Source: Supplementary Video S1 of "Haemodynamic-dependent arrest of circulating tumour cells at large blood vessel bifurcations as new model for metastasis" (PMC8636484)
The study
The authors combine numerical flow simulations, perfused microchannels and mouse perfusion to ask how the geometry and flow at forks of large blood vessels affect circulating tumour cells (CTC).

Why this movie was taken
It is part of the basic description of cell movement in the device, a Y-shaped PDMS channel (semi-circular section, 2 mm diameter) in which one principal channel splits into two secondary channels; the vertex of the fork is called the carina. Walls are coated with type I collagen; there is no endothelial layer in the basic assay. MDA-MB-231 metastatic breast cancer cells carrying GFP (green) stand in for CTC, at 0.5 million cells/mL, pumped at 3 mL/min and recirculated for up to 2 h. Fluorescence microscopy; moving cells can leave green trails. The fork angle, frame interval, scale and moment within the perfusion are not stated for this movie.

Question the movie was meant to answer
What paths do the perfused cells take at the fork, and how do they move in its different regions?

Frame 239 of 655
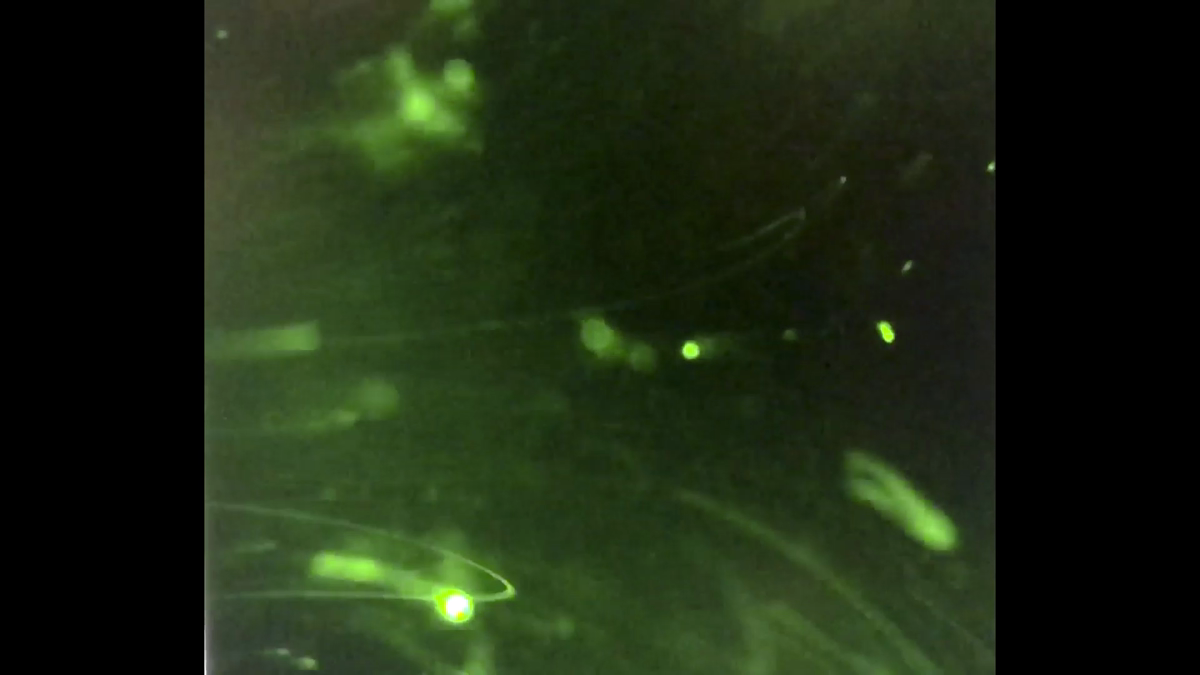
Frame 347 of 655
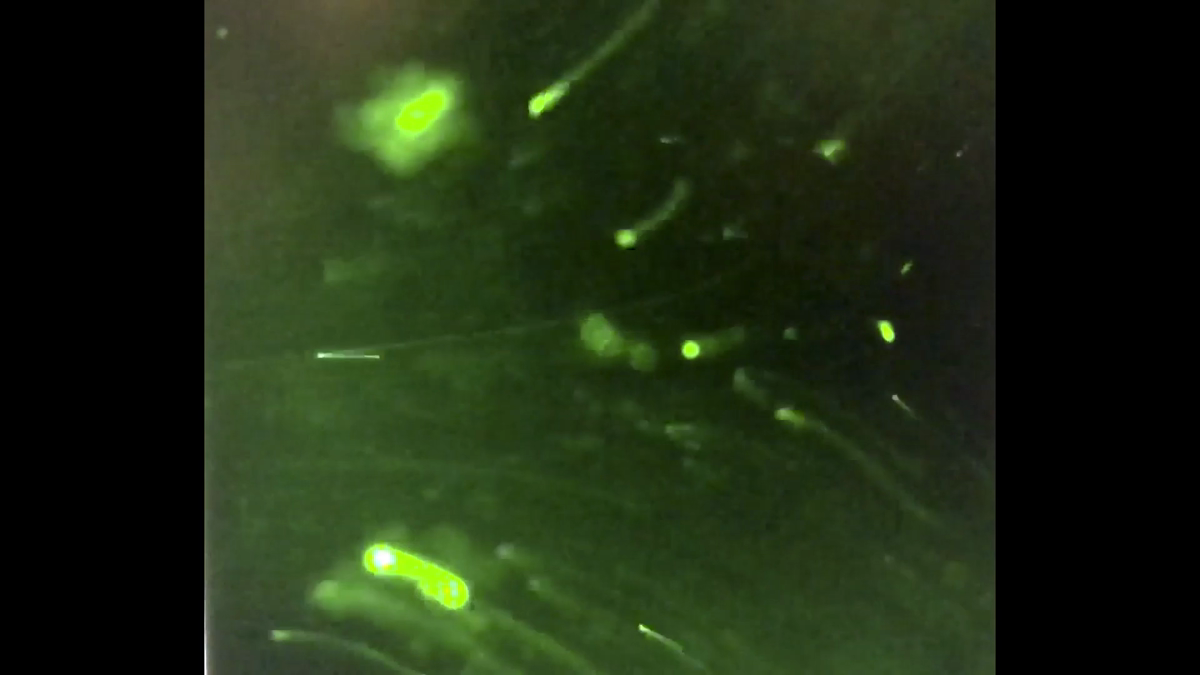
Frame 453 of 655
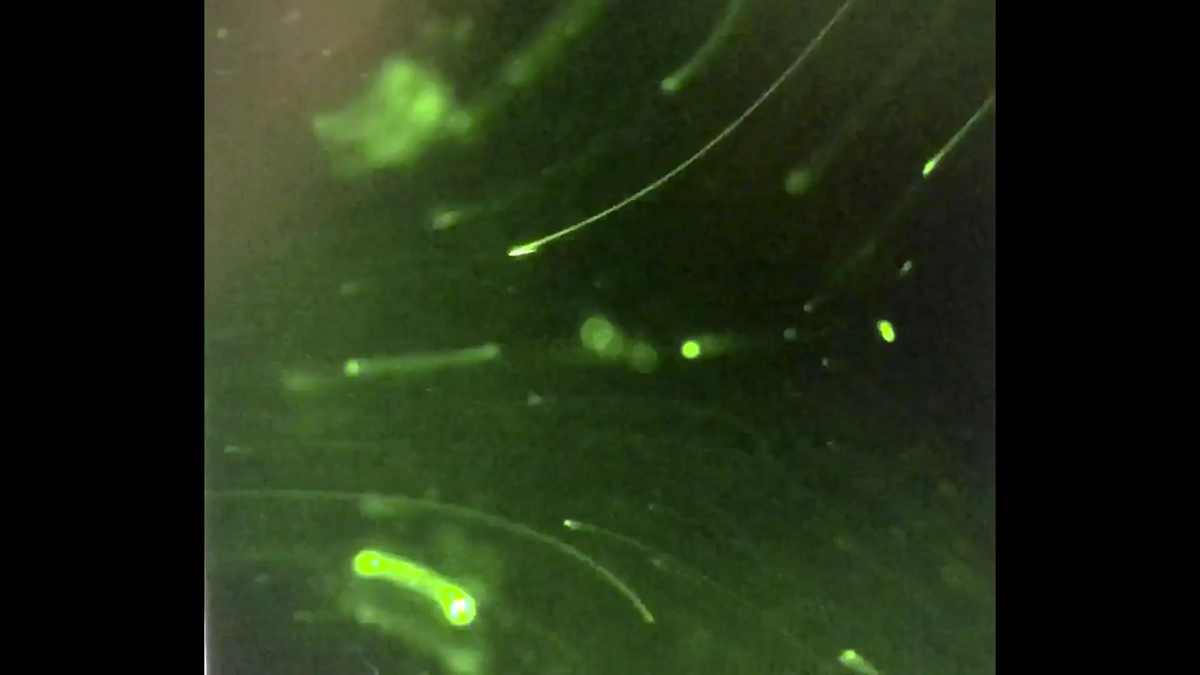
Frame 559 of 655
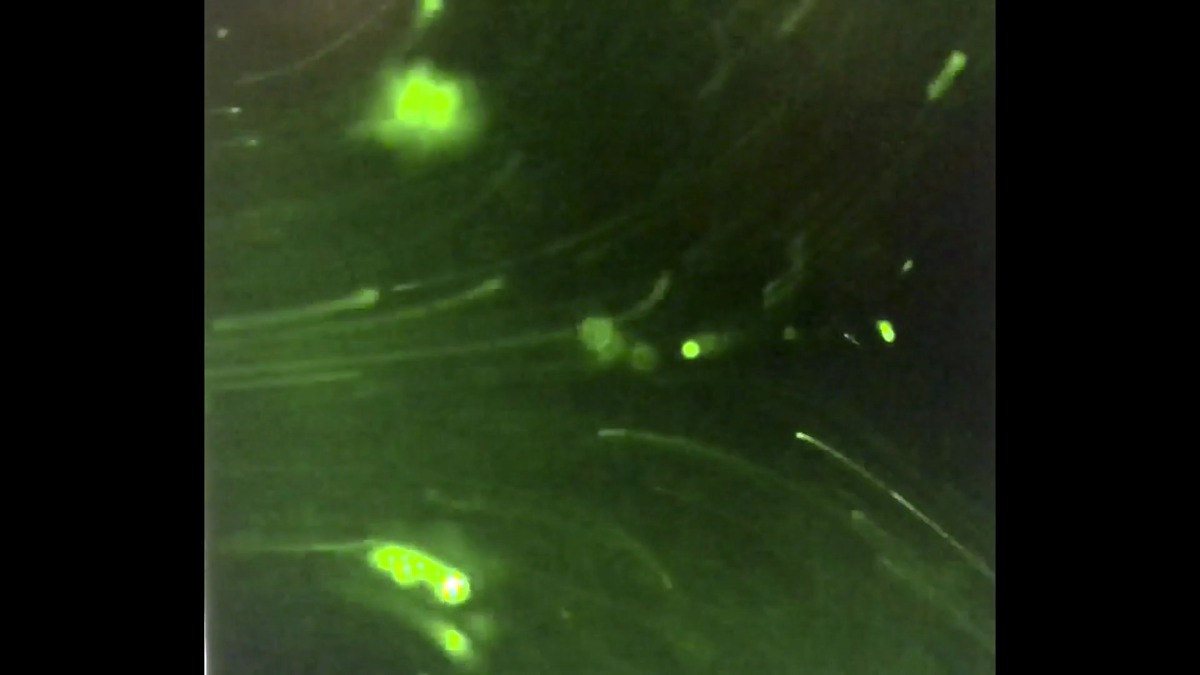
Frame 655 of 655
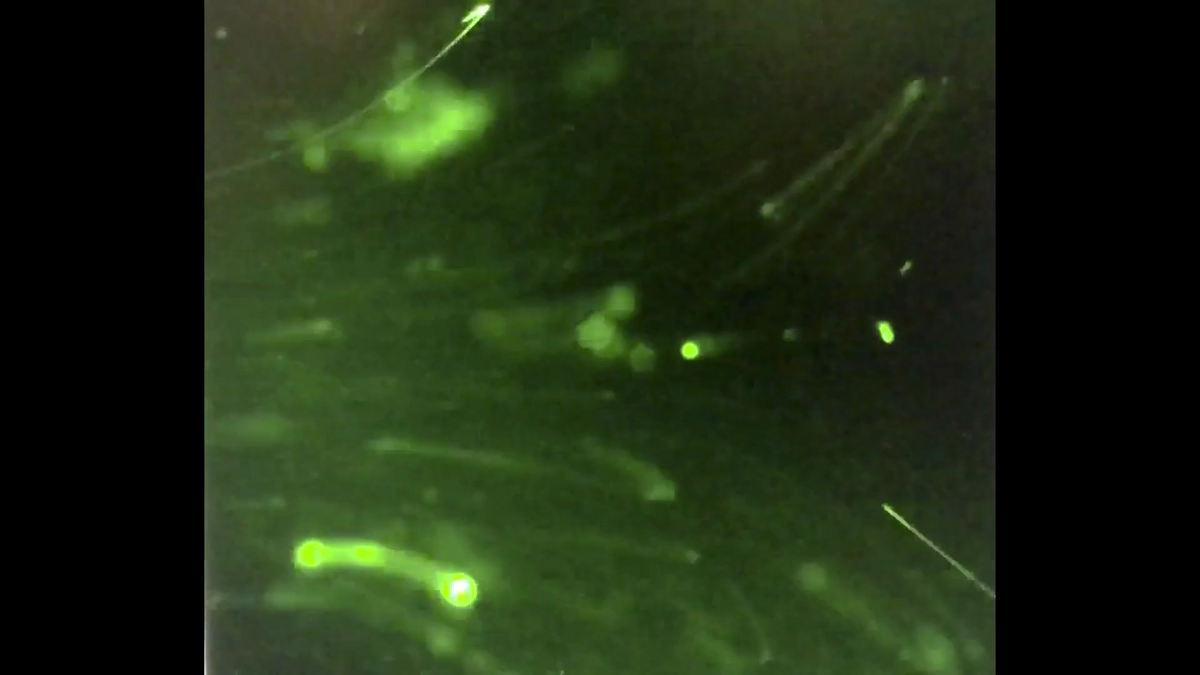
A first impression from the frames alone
Held cells form a nearly straight row along the dividing line, extending well upstream of the carina. The blurred pair, the round cell, a faint fixed spot and the carina cell stay in place throughout the live part and lie almost on one line, the fork's midline. Elsewhere only one faint spot by the flank, and later a dim speck, look fixed. Simple impact at the vertex would give cells at the vertex only. Focus also changes along the row: the pair is most blurred, while the round and carina cells are sharp, so the row may follow a tilted or curved wall. Inference: the line where near-wall flow splits sideways has little crosswise drag, so it may collect or retain cells far ahead of the carina. There are few cells, and their arrival was not recorded.

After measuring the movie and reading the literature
Fixed cells roughly lined up before fork
In one channel, four or five stuck tumour-cell objects lie roughly along the line where the flow splits, but once the known pile-up near the fork is allowed for they are too few to show a true row, and the paper's own figure already pictures them.

First, what could not be tested: no replicate field, 3D position, bright field of this view or inert-bead run is available, and the only other movie has no tumour cells. The cause of the row is therefore untested.

The objects are real. A blurred pair, a round cell, a faint spot and a carina cell keep their places in 221 of 221 live frames and make unbroken kymograph stripes while other cells streak past. They lie roughly on a line (8 px scatter over 290 px), which matches the measured dividing line of the flow near the carina and within tens of pixels upstream.

Whether this is a row is weak. Of six brighter isolated fixed objects other than the carina cell, four lie in the midline strip. That is unlikely if cells could sit anywhere in the field, but the paper already shows arrest concentrated near the fork. Placing objects only near the fork and counting the touching pair as one event leaves 3 of 5, P=0.010 for the midline but 0.13 for any line; adding the two flank clumps gives 0.029 and 0.33; also dropping the faint spot gives 0.13 and 0.83. Fixed objects also exist off the row, four of them passing the strict every-frame test, contrary to the first reader. The pair is much softer than the round and carina cells, so the objects are not in one layer.

A flow mechanism gets mixed evidence. Slow passing cells are commoner on the midline near the carina (9 of 168 versus 6 of 439) but not upstream around the pair (5 of 191 versus 6 of 378). The first is the residence already shown in Fig 1G; the second is where the claim needs support.

The paper reports arrest in the area in front of the carina and pictures these objects in Fig 1D, E and G without comment. With more cells its images show broad upstream fans, not lines. Simulated paths gather on the midline. A structural rival is visible: all three bright-field devices in Fig 3C have a bright midline line upstream of the tip, possibly a moulded ridge. Arrested cells there do not follow it, and it was not imaged here.

Most likely this is a sparse view of the known arrest zone. Branch-point adhesion is known. What is left as new is only an unremarked alignment of a few objects in one device. The two printed scale bars for this field disagree nearly twofold.

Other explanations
1) Moulded ridge or seam on the bisector (about 17%). For: all 3 bright-field devices in Fig 3C show a bright midline line upstream of the carina, about 0.7-0.9 mm by the printed bar; Fig 3A has a similar band. Masters were laser-hatched at 25 um; Fig 1F shows V-shaped terraces. That it is a ridge where two half-round roofs meet is inference. Against: arrested cells in Fig 3C do not follow it; not imaged in this field; round and carina cells are both sharp, unlike cells on a steep roof ridge.

2) The wall dividing line itself collects cells (about 8%). For: row and dividing line roughly coincide; nearer the carina (x 700-870), slow transient tracks are more frequent in midline bands, 9 of 168 versus 6 of 439 (Fisher P=0.008, bands pooled post hoc). Against: around the pair and just upstream of the round cell (x 540-680) there is no such excess, 5 of 191 versus 6 of 378 (P=0.52). So slowing is seen near the carina, where the paper already reports residence, but not far upstream where the claim needs it. Along-stream drag persists on such a line until the stagnation point (established knowledge). No arrival, no replicate.

3) Ghosts, debris or dust (about 5%; more for the faint spot). For: fixed diffuse tail beside the round cell reaching towards the faint spot; faint ring near (860,260). Against: the main objects are green and cell-like.

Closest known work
PMC8636484 (source, opened): nearest. Same device and cells; reports arrest in front of the carina and pictures these objects. Left as new: only the unremarked rough alignment in this one field.

PMC7928530 (opened at passages): simulated tumour cells adhere more at microvascular bifurcations, with bonds at an apex; cites in vivo and printed-vessel work on branch points. Differs: capillary scale, red cells, no row on a dividing line.

PMC6680389 (opened at passages): near-zero shear at a chip fork. Differs: endothelial sprouting.

PMC7813873 (abstract only): laser-engraved V-shaped microstructures focus particles and live cells; relevant to the ridge rival, no arrest.

PMC11163055 (abstract only): computed cancer-cell adhesion in curved vessels.

No row of arrested cells along a dividing line was found in eight searches.

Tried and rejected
Whole-field random placement as the only null: too generous; with a near-fork null and the pair as one event the any-line result is lost.

Slow moving cells along the whole midline: excess near the carina only, none at x 540-680.

Row on one tilted wall: not supported by focus values.

Drift or splicing: cannot make the row; it stays while trails change, with an offset of about 4 px from the first frame used and stable after.

Growth of the row: not seen in kymograph or close-ups; the blob beside the pair in frame 655 cannot be followed past the end.

Linear dividing-line fits are biased upstream by asymmetric angles, so local sign changes are quoted too.

